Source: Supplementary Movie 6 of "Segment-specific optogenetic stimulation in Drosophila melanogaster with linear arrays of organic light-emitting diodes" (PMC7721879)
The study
The authors place third-instar Drosophila larvae on a linear array of tiny blue light sources (OLEDs) and use light-gated channels to change sensory neuron activity in chosen body segments while filming behaviour.

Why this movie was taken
It tests light that moves along the body from posterior to anterior. The larva is 5-40-GAL4 > CsChrimson: all sensory neurons carry CsChrimson, a channel that activates them in light. It is pinned dorsal side up in a water-filled PDMS channel on the array. Six pixels, each 100 µm wide and 400 µm apart, are lit in turn, 0.5 s each (3 s in total) or, in a slower version, 1 s each (6 s). The text cites this movie for both speeds; how the clips are arranged is not certain. Power density 30 µW/mm². Greyscale images under 850 nm infrared light, recorded at 25 Hz; no fluorescent marker is described. Marks show where and when OLEDs are on. Clock in seconds; scale bar 500 µm.

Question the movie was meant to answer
How, if at all, do the larva's body movements change when light is moved along its abdomen, and does the speed of the light matter?

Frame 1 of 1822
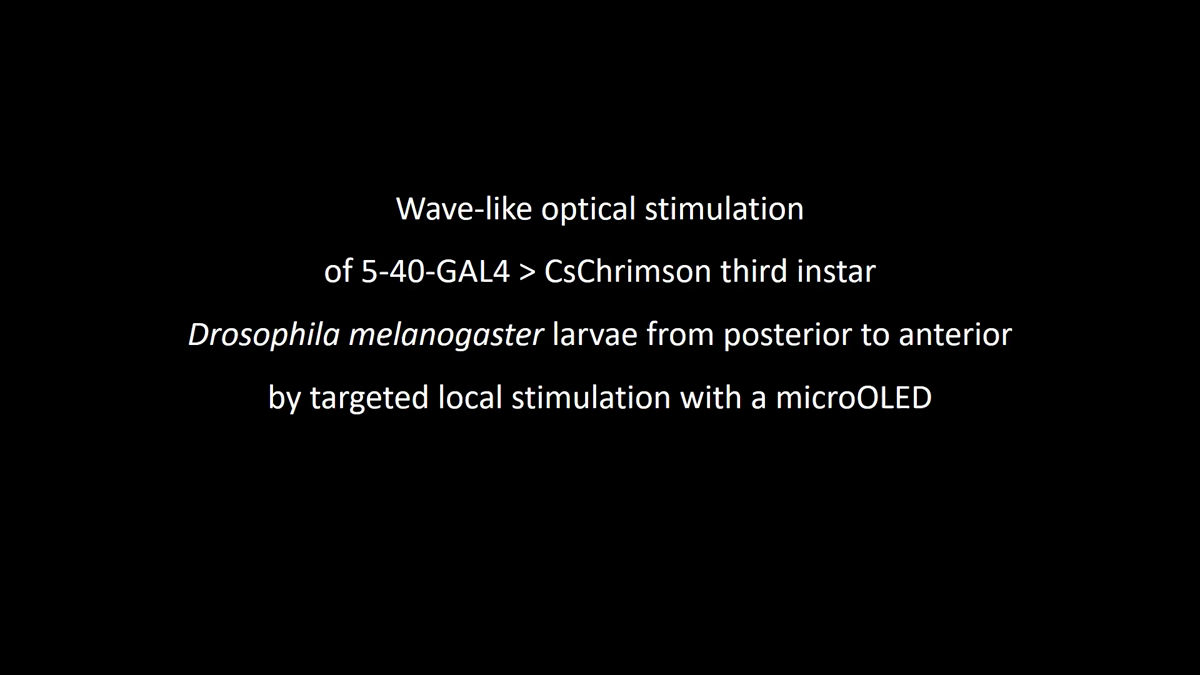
The system is the locomotor circuit of a third-instar Drosophila larva: repeated body-wall segments, each with its own muscles and sensory neurons, wired to central circuits in the ventral nerve cord. From other work, a forward crawl is a wave of muscle contraction that passes from tail to head, usually in about a second or a few. Proprioceptors report each segment's shortening and help the wave move on, while chordotonal neurons sense vibration and class IV neurons detect harmful stimuli, driving startle, turning or escape.

Here 5-40-GAL4 puts CsChrimson, a light-gated cation channel, in all these sensory neurons, so light should depolarise touch, stretch and nociceptive cells together. Lighting six sites in turn from posterior to anterior sends a false sensory wave in the direction of forward crawling, stepping about 400 µm every 0.5 s or 1 s. If central circuits use the order and timing of segmental feedback, it could trigger, speed up or entrain forward waves; the mixed input could equally halt movement or cause local contraction.

This opening frame is only a title naming the genotype, stage and direction of stimulation. No larva is visible, so its resting posture, ongoing movement and response to light cannot yet be judged.

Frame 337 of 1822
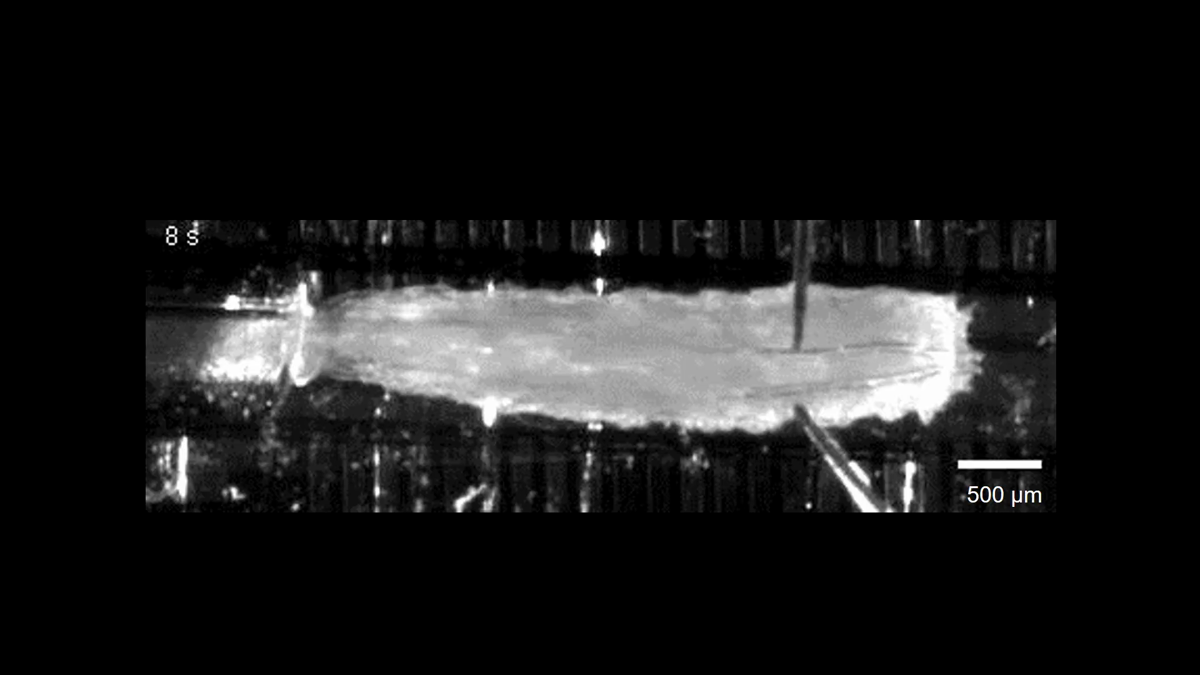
The larva has come into view in the faster protocol, six steps of 0.5 s, and at 8 s it is probably between stimuli, since no OLED mark is visible. The animal lies extended along the channel, about 4 mm long, with no sharply narrowed or bunched segment in its outline. A strong contraction wave is therefore not obvious here, but a single view cannot tell whether the muscles are at rest or between waves.

Paired dark lines run along the dorsal side and converge toward the broader end; these are probably the tracheal trunks heading for the posterior spiracles, making the tapered end the likely head. If so, a forward wave would travel from the broad end toward the tapered one.

Six sites at 400 µm spacing span roughly 2.1 mm, about half the body, so the false sensory sequence would reach only some segments. The pins may also stretch or load proprioceptors. No response to light can be judged yet.

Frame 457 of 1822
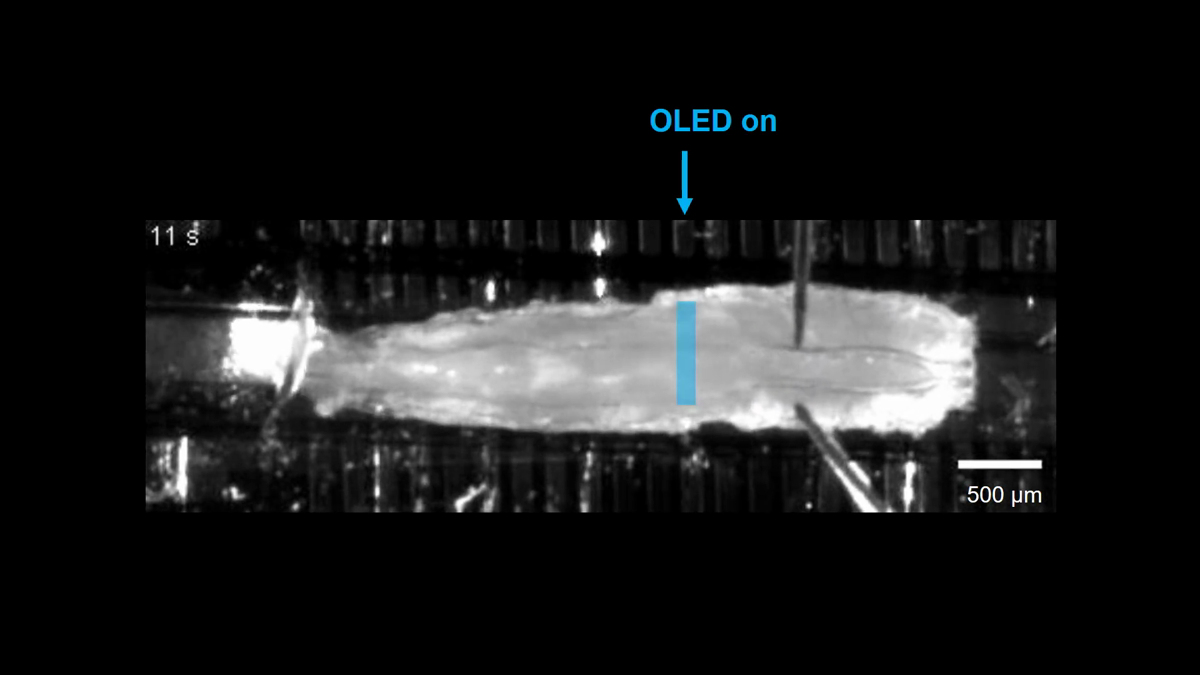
The false sensory wave is now followed by a contraction that moves headward close to the light. The larva barely changed before illumination. About half a second later, as light reaches the second site, the front half swings to one flank by roughly 150 µm, while bunched tissue lies behind the posterior pins and the tracheal trunks start to bow. With the third site lit, the segments at and just ahead of those pins shorten and pull the whole front half tailward by nearly 200 µm, so the head beyond its restraint becomes compact. At the fourth site the bunched flank lies just behind the light, where a step in the outline marks its leading edge.

Light starting at the broad end supports my reading of that end as posterior. The swing precedes light in the front half, so intersegmental or brain circuits probably relay the posterior input, though the pins may pass on some pull. Tail-to-head bunching fits a forward wave in which each lit segment helps recruit its own muscles. The sideways swing also fits a startle or escape response. A spontaneous movement remains possible after one trial.

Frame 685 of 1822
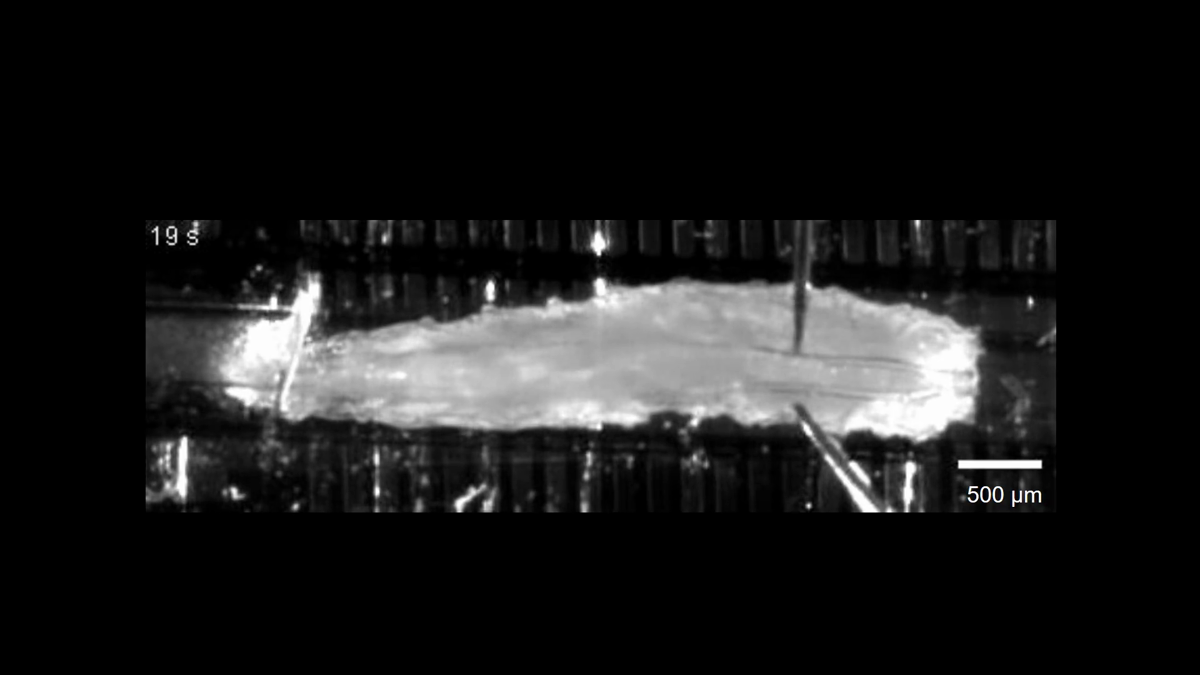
The contraction finishes its headward passage just after the light ends, and the motor circuits then fall quiet. During the fifth and sixth sites the bunched flank moves forward through the mid-body, falling a few hundred micrometres behind the light, while the segments near the posterior pins lengthen again. Between about 12 and 13.5 s the front half slides back headward by roughly 150 µm, and the head beyond the restraint spreads out from its compact shape, probably as muscles relax and internal pressure re-extends the body. The sideways displacement does not reverse: the front half stays about 250 µm to one side, so the larva has settled into a new posture.

The body then holds nearly still until 19 s. CsChrimson closes well within a second in other work, so sensory drive should stop soon after the light. The stillness suggests that the sequence evoked one short forward contraction rather than starting a self-sustaining crawling rhythm. Quiet before and after makes a spontaneous movement less likely, though one trial cannot exclude it, and the restraint may suppress further waves.

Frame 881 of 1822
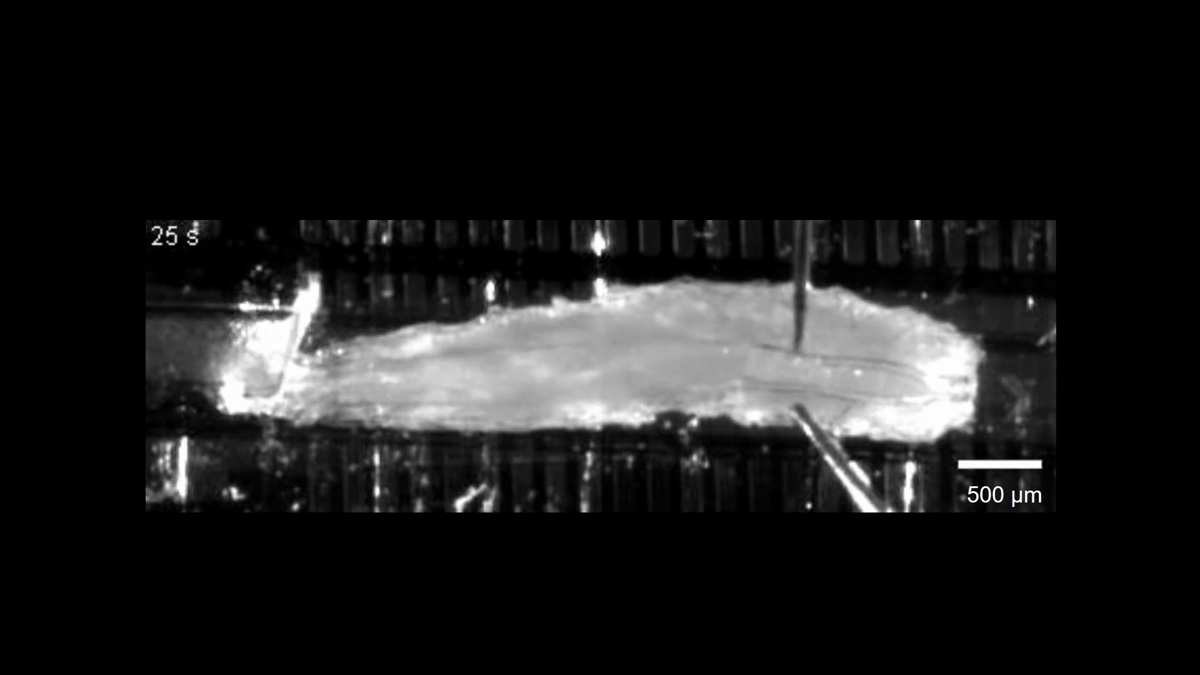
The motor circuits answer a second false sensory wave with a weaker version of the same response, which makes a chance movement in the first trial less likely. The larva is still for about 0.4 s after the first site lights. The tail then draws in by only about 40 µm, and bunching appears behind the posterior pins, then just ahead of them by 21 s, then further forward in the mid-body flank by 22 s, keeping roughly to the pace of the light. The segments ahead are pulled tailward by about 50–100 µm as this happens.

The front half does not swing again. It was already displaced to one side after the first trial and moves sideways by only a few tens of micrometres, so the first swing was not a required part of the response. After the light ends near 23 s the front slides partly back headward and the body becomes still.

The light advances about 800 µm per second, and a shallow headward contraction follows it through the posterior and middle segments. Stray light from the lit site brightens nearby tissue slightly, but the displaced landmarks show that the muscles really shortened. No strong constriction reaches the head, so a weak or incomplete forward wave is the closest description.

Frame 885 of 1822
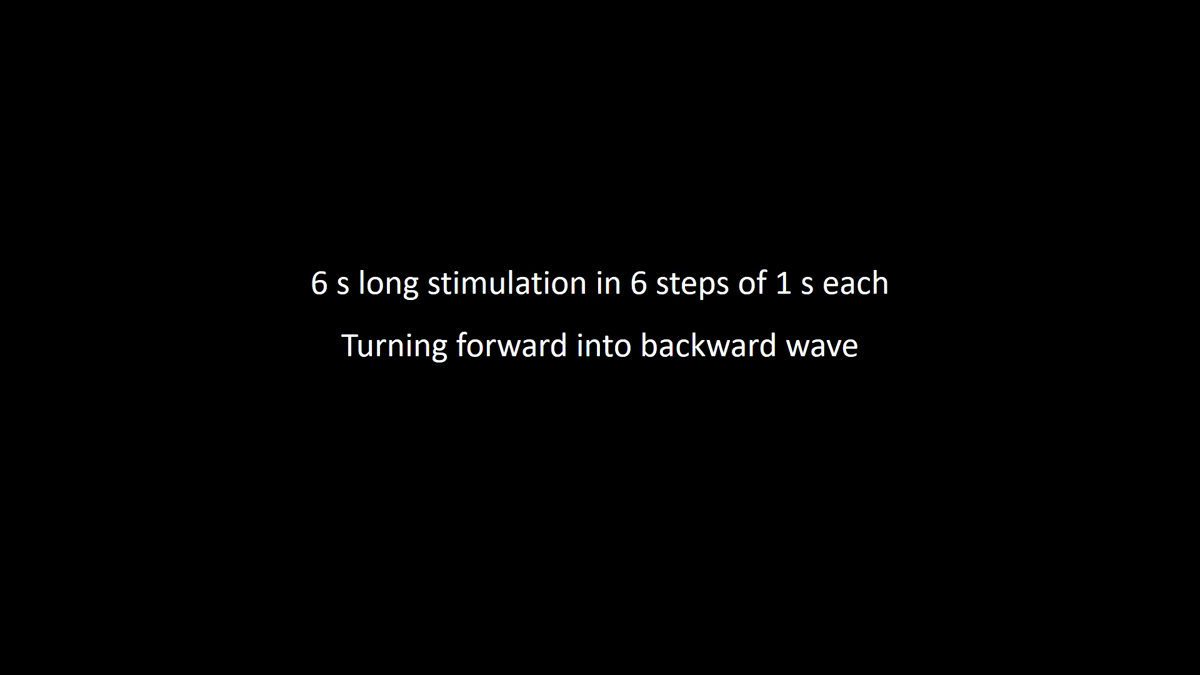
The larva is out of view here, so nothing new can be said about its muscles. The title announces the slower sequence, six steps of 1 s, and gives the authors' reading in advance: a forward wave turning into a backward one.

At this pace the false sensory wave advances about 400 µm per second, and each site is driven for twice as long. A natural forward wave could therefore outrun the light, leaving sensory neurons behind its front active out of step with the muscles. In other work, forward and backward circuits inhibit each other, and touch or nociceptive input favours forward escape from the tail but backward escape from the head, partly through Wave neurons. Light moving toward the head could thus first support forward waves and then tip the circuit into reverse.

Because the larva is pinned, a reversal must show as contraction changing from tail-to-head to head-to-tail order, rather than as backward travel.

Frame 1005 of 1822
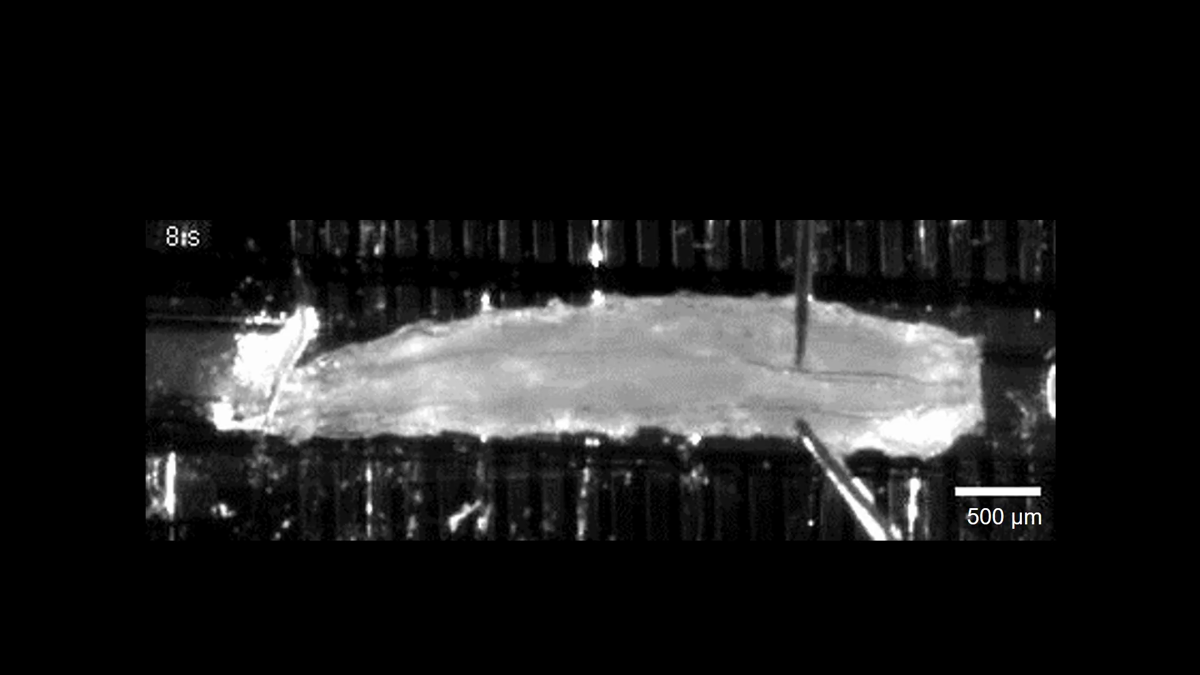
The larva is at or near rest before the slower false sensory wave. No OLED mark is visible at 8 s, so CsChrimson is probably closed and the sensory neurons are signalling only the natural load of body posture and restraint. The animal lies extended over about 4 mm, with a tapered front and a broad, blunt tail. The visible tracheal trunk runs fairly straight through the posterior segments, and no segment is sharply narrowed. Those segments are therefore probably not strongly shortened, unlike the bowed trunks during the fast sequence.

One flank is more arched than the other, which could reflect uneven muscle tone or simply how the restraints hold the body. They may also load proprioceptors where they touch it.

The clock has restarted, so this is a separate recording, and whether it is the same larva is uncertain. A single posture cannot show whether a spontaneous forward wave is already under way, so the claimed reversal remains untested.

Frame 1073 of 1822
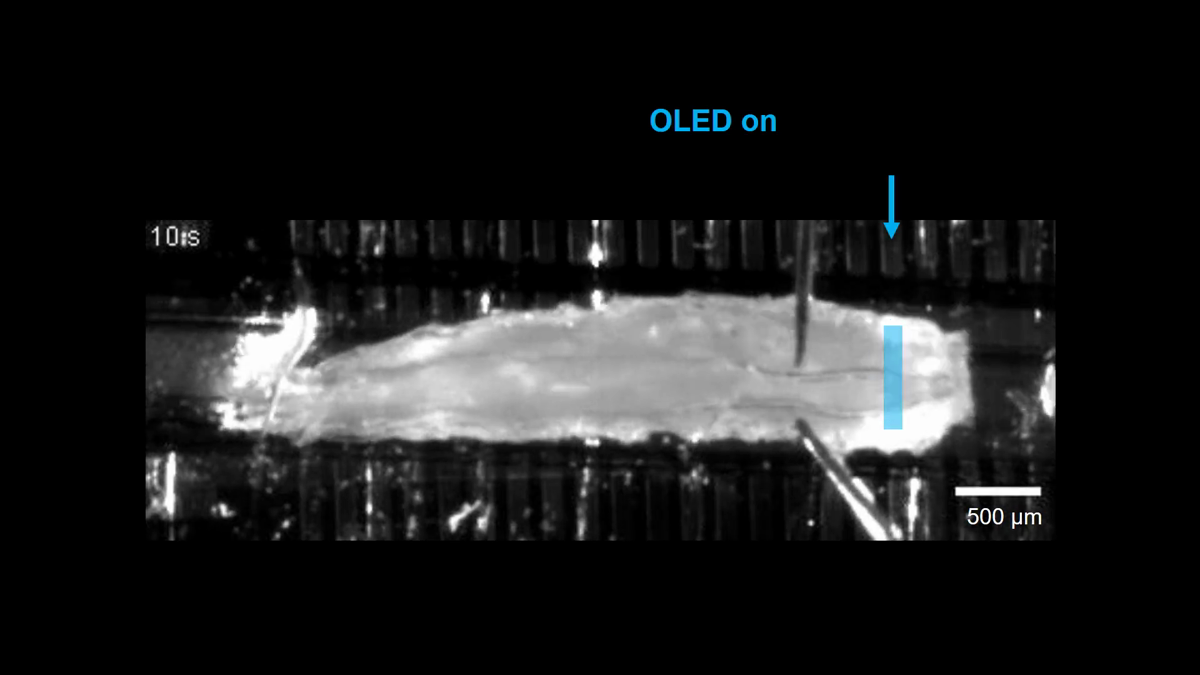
The posterior segments contract almost as soon as their sensory neurons are driven, as expected at the start of a forward wave. The larva stays essentially still through 9 s, which argues against an ongoing spontaneous wave. Within about 0.25 s of the first tail site lighting, the tail tip draws in by roughly 50–100 µm, the flanks there become fuller and rounder, and the tracheal trunks shift forward and bow slightly. Shortened body wall displacing tissue headward would explain this; the brighter flanks are probably bunched fat body and cuticle with a little stray OLED light.

The delay suits a rapid reflex: CsChrimson depolarises the sensory neurons, and nerve cord circuits probably recruit segmental motor neurons. The head end also shifts slightly at its restraint, through either pull along the body or relayed motor output. The mid-body shows no clear constriction, so a travelling wave, and the claimed reversal, remain to be seen.

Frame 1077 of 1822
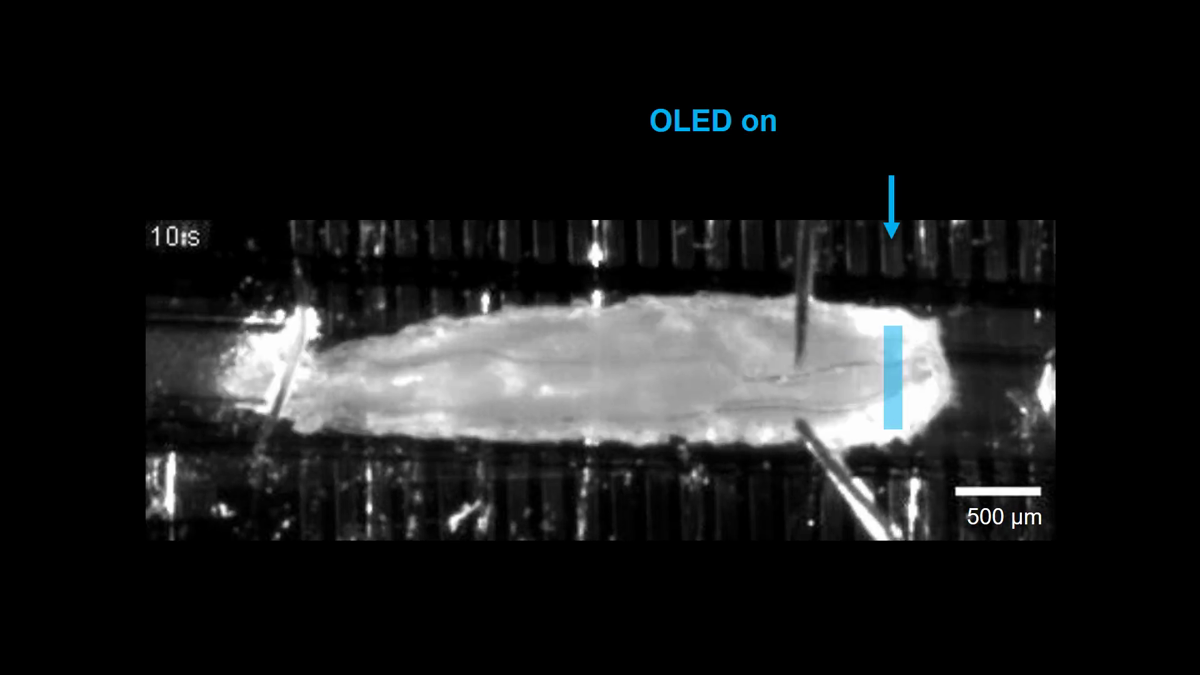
The posterior contraction strengthens quickly and spreads headward while the light stays on the first tail site, so the motor response is already running ahead of the false sensory wave. In roughly 0.15 s the tail tip draws in by a further 100 µm or so, carrying the spiracle region and rear tracheal trunks forward. The bright, bunched flank tissue extends past the lit site toward the posterior pins; because the light has not moved, compacted body wall explains this better than the stray OLED light I considered earlier.

The trunk also becomes wavy in the front half, and the head shifts at its restraint, although the mid-body outline barely changes. In other work, each forward crawl cycle begins with tail, gut and head moving nearly together before the abdominal wave follows. The same piston-like push of internal tissue probably acts here, so this looks like the launch of a forward wave. A purely local tail withdrawal reflex remains possible until mid-body segments contract in order.

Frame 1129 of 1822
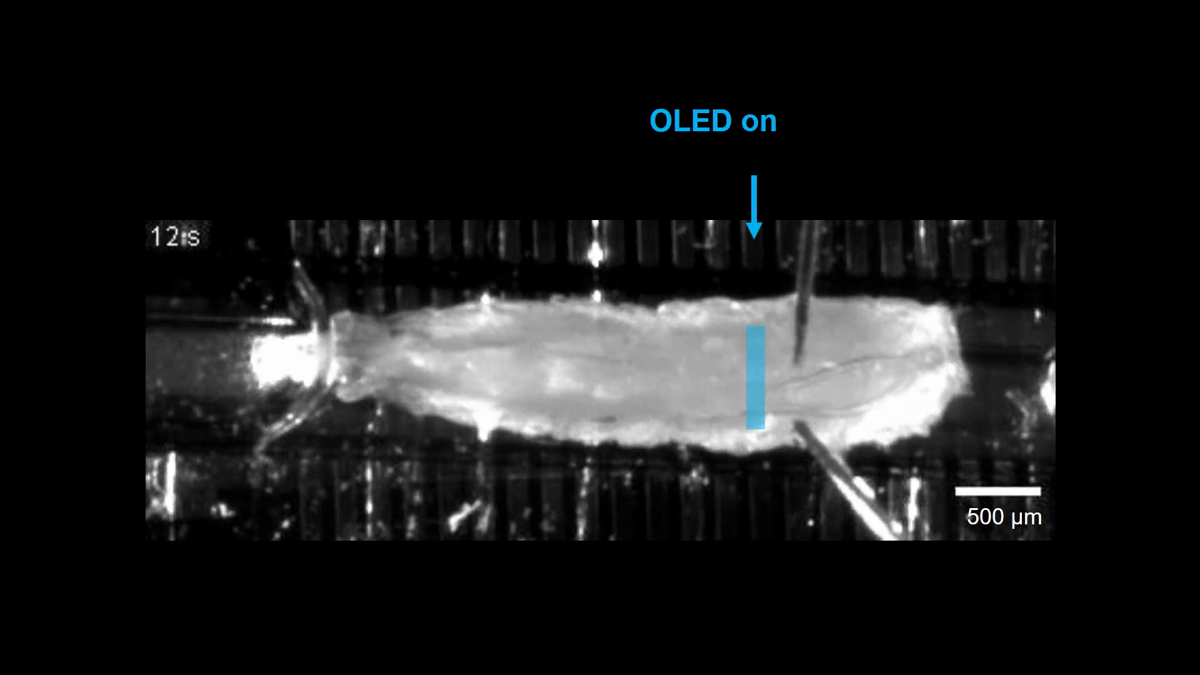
The contraction leaves the tail and travels into the mid-body ahead of the light, the order expected of a forward wave. The tail tip reaches its shortest, about 260 µm in, some 0.5 s after onset. It slips back only slightly while the first site is lit, so sensory drive there probably keeps the last segments short; most of its return, about 150 µm, comes as light moves through the second site to the third.

Meanwhile the bunched flank, first confined behind the posterior pins, appears just ahead of them by about 11 s and forms a step several hundred micrometres further headward by 12 s. Its leading edge is then well in front of the lit site, so intersegmental circuits probably carry it. The head is also pulled tailward early, bowing its flexible restraint, and stays compact, either through pull along the body or early anterior recruitment.

Ordered bunching from tail to mid-body weakens both a purely local tail reflex and a single sustained hunch. The head's early shortening is less orderly, so mixed startle input may act alongside the wave.

